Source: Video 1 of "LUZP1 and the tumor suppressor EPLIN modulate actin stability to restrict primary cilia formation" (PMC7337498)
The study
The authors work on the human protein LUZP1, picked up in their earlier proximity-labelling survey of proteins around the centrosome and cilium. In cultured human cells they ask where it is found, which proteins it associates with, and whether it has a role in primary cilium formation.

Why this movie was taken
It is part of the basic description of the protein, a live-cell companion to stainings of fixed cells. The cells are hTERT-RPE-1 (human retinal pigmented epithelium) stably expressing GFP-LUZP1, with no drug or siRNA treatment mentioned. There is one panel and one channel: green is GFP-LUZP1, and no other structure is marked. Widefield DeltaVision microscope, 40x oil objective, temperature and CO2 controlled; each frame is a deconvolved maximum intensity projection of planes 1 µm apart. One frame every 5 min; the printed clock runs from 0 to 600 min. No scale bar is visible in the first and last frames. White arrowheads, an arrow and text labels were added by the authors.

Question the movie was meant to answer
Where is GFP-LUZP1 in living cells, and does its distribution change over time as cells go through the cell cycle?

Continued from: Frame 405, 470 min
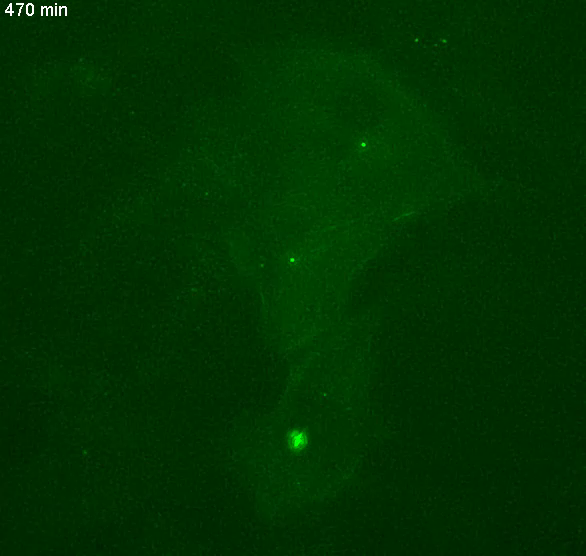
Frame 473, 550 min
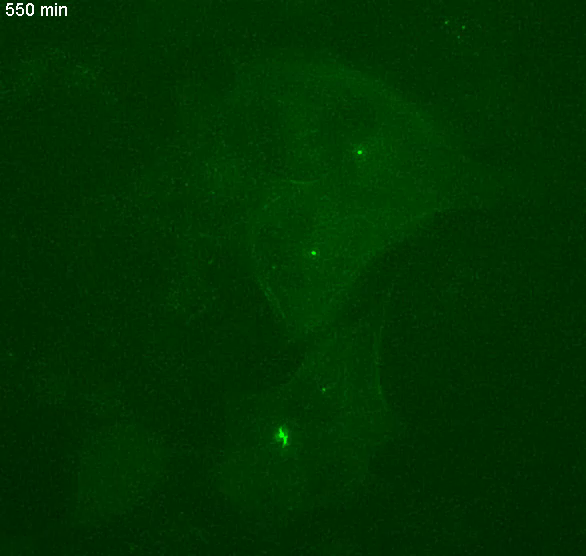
The lower-left cell now enters mitosis, as its centrosomal LUZP1 disappears. Its weakened focus is last clear at about 515 min and is lost by 525 min. The cell then draws in its margins, leaves a strand toward the lower-central daughters, and by 545-550 min is a compact, brighter, blurred body without a nuclear shadow, probably rounded up above the focal plane. Blurring could hide a last weak focus, but most of the signal had gone while the cell was flat and the focus sharp. The order matches the lower-central cell: centrosomal loss, then rounding.

The earlier daughters stay linked by a persistent midbody rather than visibly completing abscission, and its LUZP1 compacts. The rounded, lobed mass of 470-480 min narrows by 495 min and remains a small, jagged, elongated structure to 550 min, about 135 min after furrow closure. LUZP1 may be leaving its periphery as the bridge matures, though settling into focus could also remove the halo. A severed remnant could look the same without a bridge marker.

The upper daughter's focus roughly doubles from its 440 min level by 530-550 min, strengthening the centrosome reading, but stays under half as bright as those in the two upper cells. The lower daughter has a much fainter dot that moves smoothly from 470 to 510 min, then is lost near the midbody's glare; it may be its centrosome.

As the upper daughter's left side bundle fades, LUZP1 builds along its opposite edge by 535 min, suggesting tension shifts there.

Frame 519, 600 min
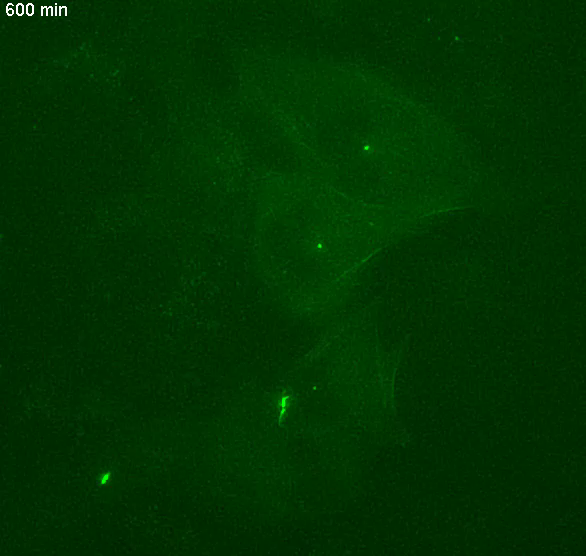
The lower-left cell divides, repeating the LUZP1 route from furrow to midbody. At 560 min LUZP1 forms a curved band between its two lobes, probably on the constricting actomyosin ring, about 35 min after its centrosomal focus was lost. By 565 min the band has closed to one spot, as fast as in the lower-central cell. The spot brightens to about 580 min, looks two-lobed at 575 min, then settles into a short rod as the daughters flatten and dim; neither shows a clear centrosomal focus. Two cells followed from the first frame have now gone through the same sequence: LUZP1 weakens at the centrosome, is lost there before rounding, marks the furrow and stays at the midbody.

The first midbody persists about 185 min after furrow closure, lengthening into a thin, uneven strand and drifting toward the upper daughter. The bridge may be stretching, but abscission remains unproven. That daughter's focus has stopped rising clearly and is still weak.

The upper two cells keep bright centrosomes while LUZP1 cables build along their right-hand free margin from 575 min and the middle cell's lower-left bundle fades, probably as tension shifts. The upper daughter's side bundle splits into converging fibres.

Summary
GFP-LUZP1 occupies two main sites in these interphase cells: a centrosomal focus and a changeable pool along fibres and cell margins, probably contractile actin. The margin pool turns over within tens of minutes. When extensions lose anchorage and recoil (about 70-75, 85, 135 and 225 min), LUZP1 collapses into dense clumps that soon disperse, while centrosomal foci persist.

Two cells show how this changes at division. In the lower-central cell the focus weakens from about 275 min, splits from 340 min, is widely spaced by 355-370 min and is lost at 380 min, probably at nuclear-envelope breakdown. The cell rounds with LUZP1 in cortical patches and retraction strands (400-405 min), then LUZP1 marks the furrow (410 min) and the midbody (415-600 min). The lower-left cell repeats this: its focus weakens from about 370 min, probably gains a separating faint partner (405-455 min) and is lost by 525 min; the cell rounds by 550 min, furrows at 560 min and has a midbody from 565 min. A fifth cell at the field edge probably divided near 170 min, leaving a midbody-like spot. The upper daughter of the first division probably regains a weak focus from 440 min, which about doubles by 530-550 min.

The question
The movie answers it fairly well. LUZP1 is at the centrosome and probably on actin in interphase (0-270 min), falls at the centrosome before mitosis (275-375 and 370-520 min), then moves to cortex (one cell, 400-405 min), furrow (410 and 560 min) and midbody (415-600 and 565-600 min). The centrosomal fall happens in two flat cells while the upper two cells stay bright, so bleaching is unlikely. It agrees with fixed RPE-1 cells, where endogenous LUZP1 is reduced at the centrosome in G2/M [PMC7363444].

Limits remain. A few weak foci could be hidden in rounded cells, bright spots saturate the display, and actin and centrosomes have no second marker. The actin assignment is inferred here, though LUZP1 is found on stress fibres in other cells [PMC7363444, PMC11335285]. No cell is followed through a complete cycle, and stably expressed GFP-LUZP1 may not match the endogenous protein.

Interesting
1. Centrosomal LUZP1 begins to fall about 100 min or more before rounding, ahead of visible centrosome separation, and returns slowly and unequally in the first daughters. LUZP1 may be removed in G2, perhaps by proteasomal degradation, as suggested from fixed cells [PMC7363444]. Confidence is moderate for the fall (two cells) and low for unequal return (one pair, faint dots). Image with a centrin marker and a G2 reporter, inhibit the proteasome or mitotic kinases, and compare many sister pairs.

2. LUZP1 lines build and fade as margins stretch and retract. LUZP1 might respond to tension or simply follow actin density. The correlation is strong, the cause uncertain. Co-image F-actin and myosin II, measure the LUZP1-to-actin ratio, then cut bundles by laser or inhibit myosin.

3. The first midbody enlarges for about 20 min after furrow closure, loses half its intense area by 470 min, and remains for 185 min; the second also brightens for about 15 min. LUZP1 may be actively recruited and retained there. Persistence is clear, but recruitment is only moderately supported because of saturation and focus, and the structure could be a severed remnant. Photobleach it, label tubulin and ESCRT-III to time abscission, and deplete LUZP1.

